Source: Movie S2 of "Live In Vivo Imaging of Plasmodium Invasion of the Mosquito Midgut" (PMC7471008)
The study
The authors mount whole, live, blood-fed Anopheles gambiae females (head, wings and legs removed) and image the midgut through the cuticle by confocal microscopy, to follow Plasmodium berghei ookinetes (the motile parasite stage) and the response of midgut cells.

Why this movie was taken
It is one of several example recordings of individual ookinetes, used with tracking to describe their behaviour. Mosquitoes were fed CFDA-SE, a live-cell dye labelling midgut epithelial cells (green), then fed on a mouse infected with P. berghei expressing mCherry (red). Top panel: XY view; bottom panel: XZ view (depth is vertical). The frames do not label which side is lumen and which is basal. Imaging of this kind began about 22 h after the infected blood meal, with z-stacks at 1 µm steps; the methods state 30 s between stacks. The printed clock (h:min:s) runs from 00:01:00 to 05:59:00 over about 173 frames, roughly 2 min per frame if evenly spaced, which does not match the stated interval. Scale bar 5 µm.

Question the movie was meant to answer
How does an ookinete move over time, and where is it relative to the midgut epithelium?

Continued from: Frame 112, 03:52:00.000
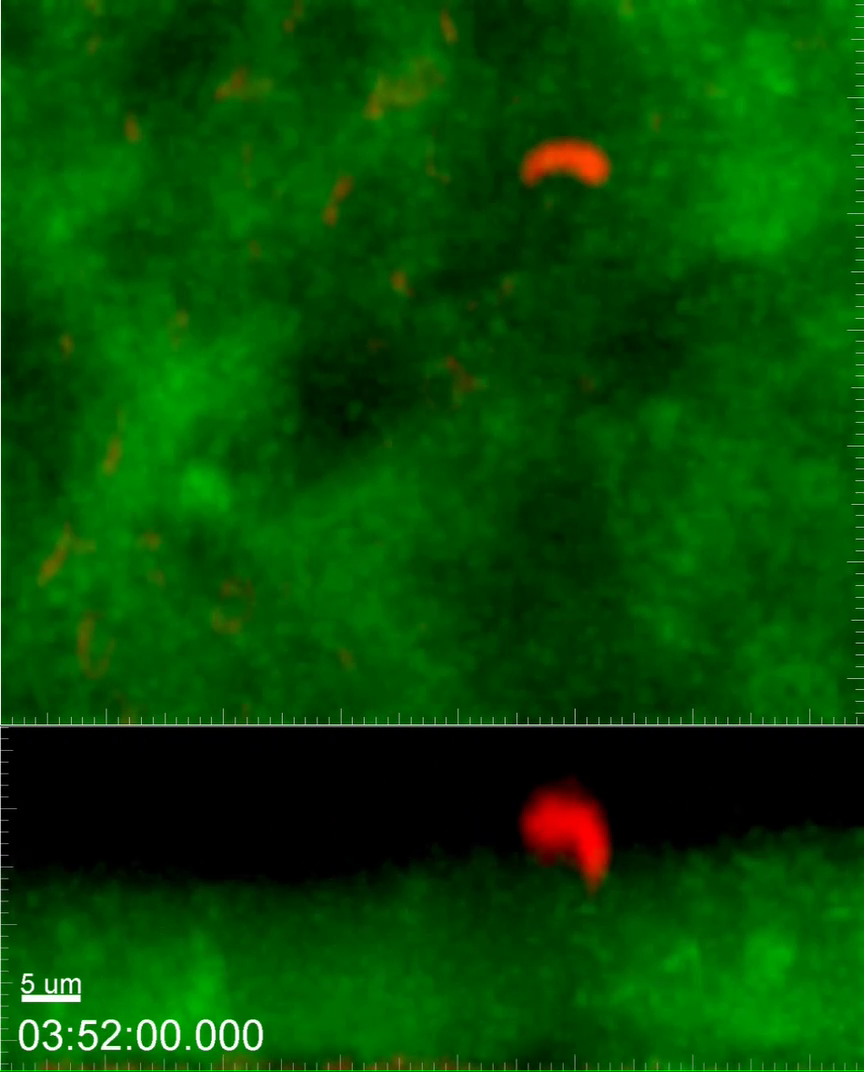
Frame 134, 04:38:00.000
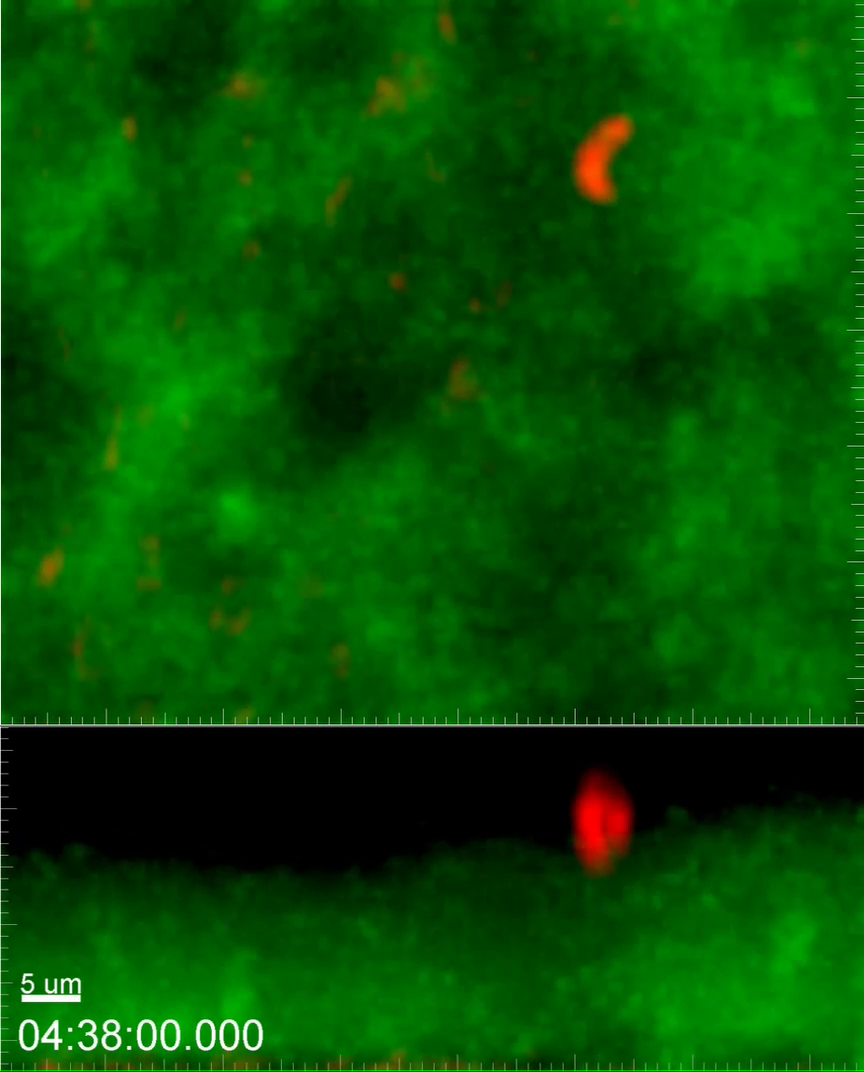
The ookinete pivots clockwise with one end apparently held at the epithelium, lets go, then almost stalls. Its rigid crescent turns about 275° net. From 03:52 to 04:21 it swings by about 140° in small, uneven steps; it then jumps almost 100° in a single two-minute interval before 04:23 and adds only about 50–70° more by 04:38. Uneven motor force or grip fits this better than steady circling.

Until 04:21 the deeper, presumed leading tip stays within about 1 µm along the surface, reaching about 2 µm below the local dye boundary, while the body swings around it. This supports a local grip, perhaps apical probing of one cell. The jump coincides with the body flattening out of its steep hook, after which the leading end no longer looks deepest, so that contact was probably released rather than being the start of entry.

The parasite's body shifts only about 3 µm, similar to the rounded dyed spot, so it may now move partly with the deforming tissue. Both the ookinete and the CFDA boundary rise 1–2 µm, leaving its relative depth little changed. No extrusion is visible.

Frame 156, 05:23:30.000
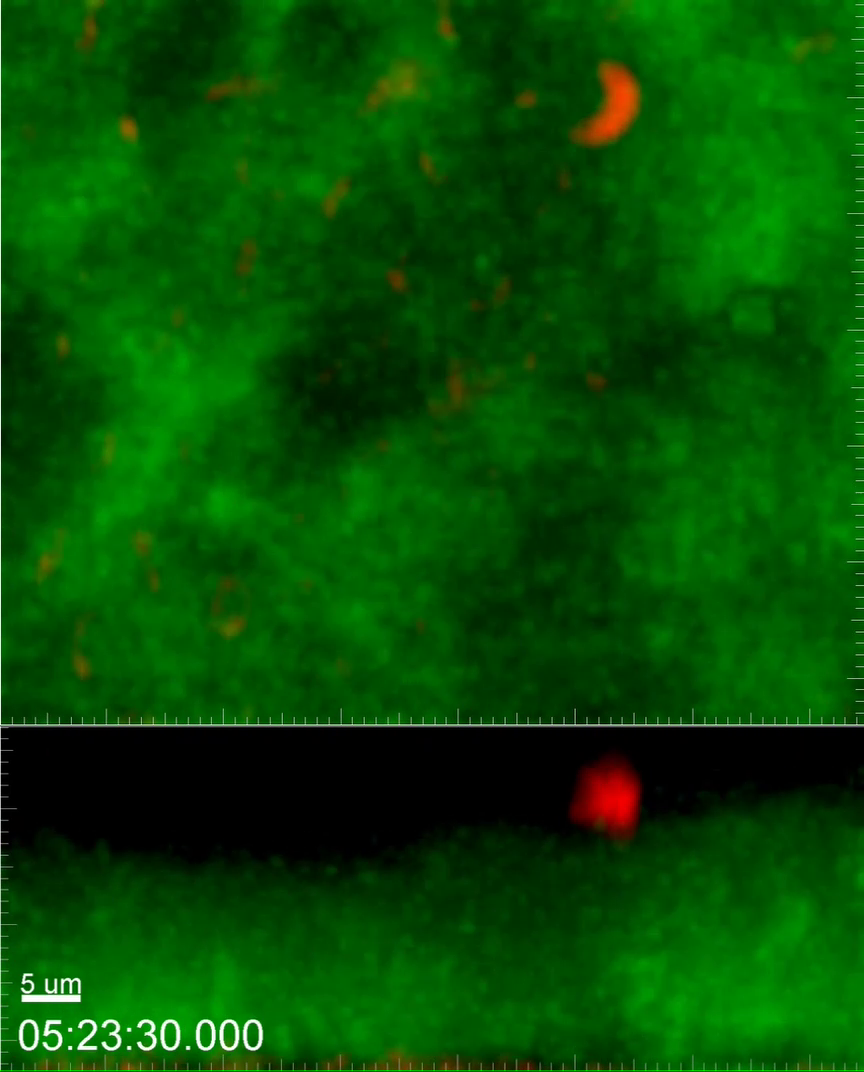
The ookinete rolls over on the surface, a change from its flat pivoting. From about 04:42 to 04:56 it looked like a short straight rod from above but stood tall in depth, with two prongs pointing toward the CFDA-labelled layer. This is its rigid crescent seen edge-on, arched with both tips down, not a straightened cell. By 05:00 it had opened to the opposite side. Its long axis kept almost the same direction throughout, turning by no more than about 25°, so it rolled about that axis rather than making an in-plane half-turn. The roll may mean one flank lost grip.

Afterwards it rocked more than it turned: it swung some 35° clockwise between 05:07 and 05:15, came back by about 20°, and ended only 15–20° from where it had opened. A rollover with the same end leading should reverse the circling, and no steady turning in either sense has resumed.

The body advanced about 5 µm, nearly half of it in that same swing, while dye landmarks moved 1 µm or less, so it slid over the cells. It now lies flatter, with its lowest end barely touching the dye boundary: the tip-down contact again did not become invasion.

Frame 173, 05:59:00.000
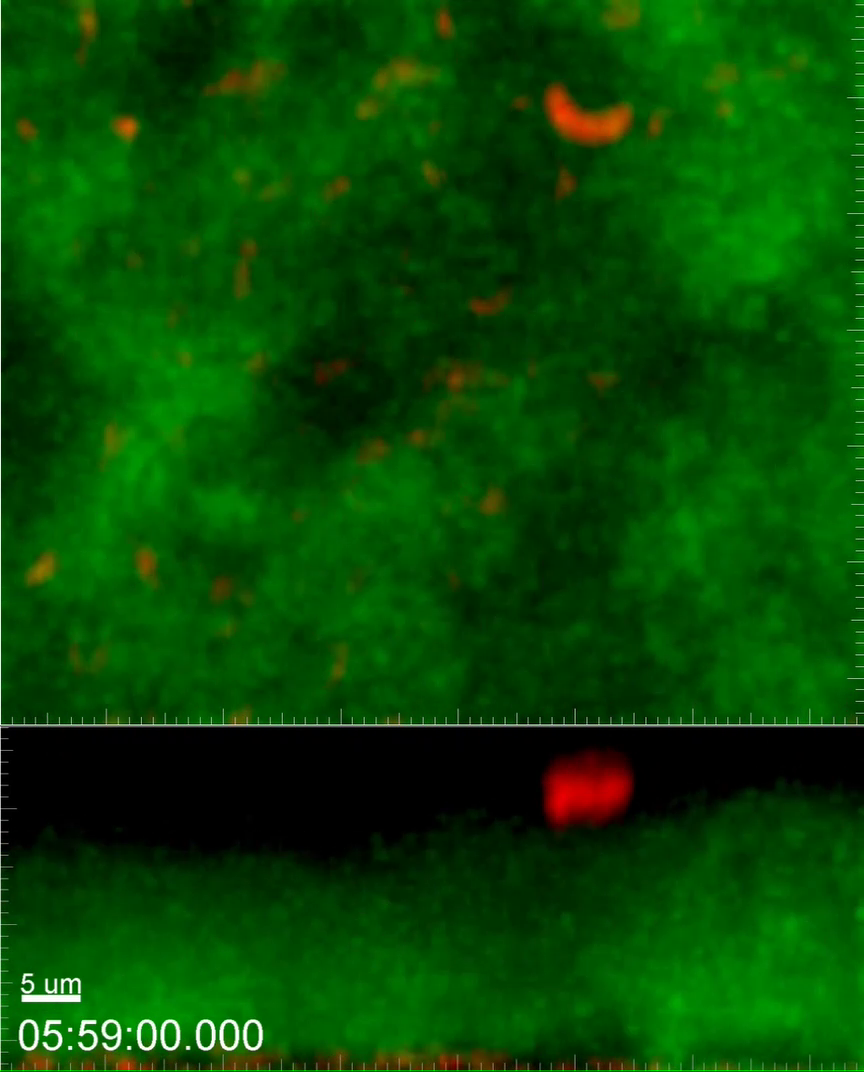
The ookinete turns slowly clockwise almost on the spot, so its motor is probably still working at the end of the recording. It hardly turned, or wobbled back about 15°, until 05:36, then swung roughly 60–70° by 05:46 and slowed to another 30–40° by 05:59. Its body slid along its own curve, with the arc's centre shifting only about 1 µm. The dye landmarks stayed put, so carriage need not be invoked.

Clockwise turning after the rollover is unexpected, because a flipped crescent led by the same end should circle the other way. Perhaps the opposite end now leads, or this slow swing is passive; the poles are unmarked, so the movie cannot decide.

In depth it still only touches the CFDA-labelled boundary, with no penetration or visible extrusion. Over nearly six hours, this parasite circled and travelled across one face without sustained entry and kept its crescent shape, with no rounding toward an oocyst. By comparison with the study's other recordings it is most likely a luminal ookinete that failed to enter while filmed, though the face is not marked here.

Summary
A *Plasmodium berghei* ookinete must cross the mosquito's midgut epithelium to form an oocyst. It glides by pulling surface adhesins rearward with an actin-myosin motor, known from other work. Here one mCherry-expressing parasite circled on one face, probably the luminal one, of the CFDA-labelled epithelium, keeping its crescent shape. Once the turning can be followed, after about 00:17, it is clockwise and steadily slows: roughly one turn in 6 minutes before 00:26, one in 12–17 until 02:18, one in 22 by 02:58, and mostly bursts and pauses after about 03:08.

Its orbit also travelled: about 14 µm by 01:26, back across new territory by 02:58, then on to its final area by about 05:20, ending about 24 µm from its start. Off-sheet mCherry bodies often moved the same way until about 03:00, so an overlying layer probably carried it in part. From 03:48 to 04:21 one tip hooked down to the epithelium while the body swung around it, then let go. Between 04:40 and 05:00 the parasite rolled over about its long axis, and it ended by turning slowly almost in place. I saw no sustained penetration, cell extrusion or rounding.

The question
The movie answers this partly. It shows clearly that this ookinete rotates and slides relative to the cells, probably with little self-driven progress: the changed headings at 00:01, 01:26 and 02:58 show turning, and the shifted position against dye landmarks shows travel. Depth is also fairly clear relative to the dye. The body overlaps the labelled layer at 00:01, mostly clears it by 02:58, dips one tip at 03:52 and rests on the boundary at 05:59.

The face is not marked. In this study's recordings with the same layout, however, a parasite reported to stay in the lumen sits on the same unlabelled side and an invading one enters from it, so failed entry is more likely than completed crossing. Axial blur and the projected depth view limit the depth reading, and the clock mismatch makes speeds uncertain; during the first 15 minutes full turns may be hidden.

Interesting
1. The ookinete slows as it gradually loses overlap with the epithelium, rising about 5 µm relative to the local dye boundary. It could be losing grip on the luminal surface, or running short of motor force; emergence on the basal side is less likely. Both trends are fairly sure, their link is not. Labelling the basal lamina or peritrophic matrix, and following the parasite to oocyst formation, would help decide.

2. One tip stays within about 1 µm along the surface while the body swings (03:48–04:21), then a jump of almost 100° ends the hold. This could be apical attachment or probing. Confidence in the hold is good; that it is the apical end is inferred. An apical marker with faster stacks would test it, and would also show which end leads after the rollover, when turning stays clockwise although a flipped crescent should reverse. Parasites lacking CTRP, a gliding adhesin, would be a useful comparison.

3. Small mCherry-channel specks become more numerous in the epithelium, with signal also growing near its opposite face. They might be parasite debris, autofluorescent granules or deeper structures entering the stack as the tissue shifts. I am sure they increase, unsure why; similar specks appear in the study's lumen recording. Imaging uninfected mosquitoes identically, with spectral separation and deeper stacks, would distinguish these.

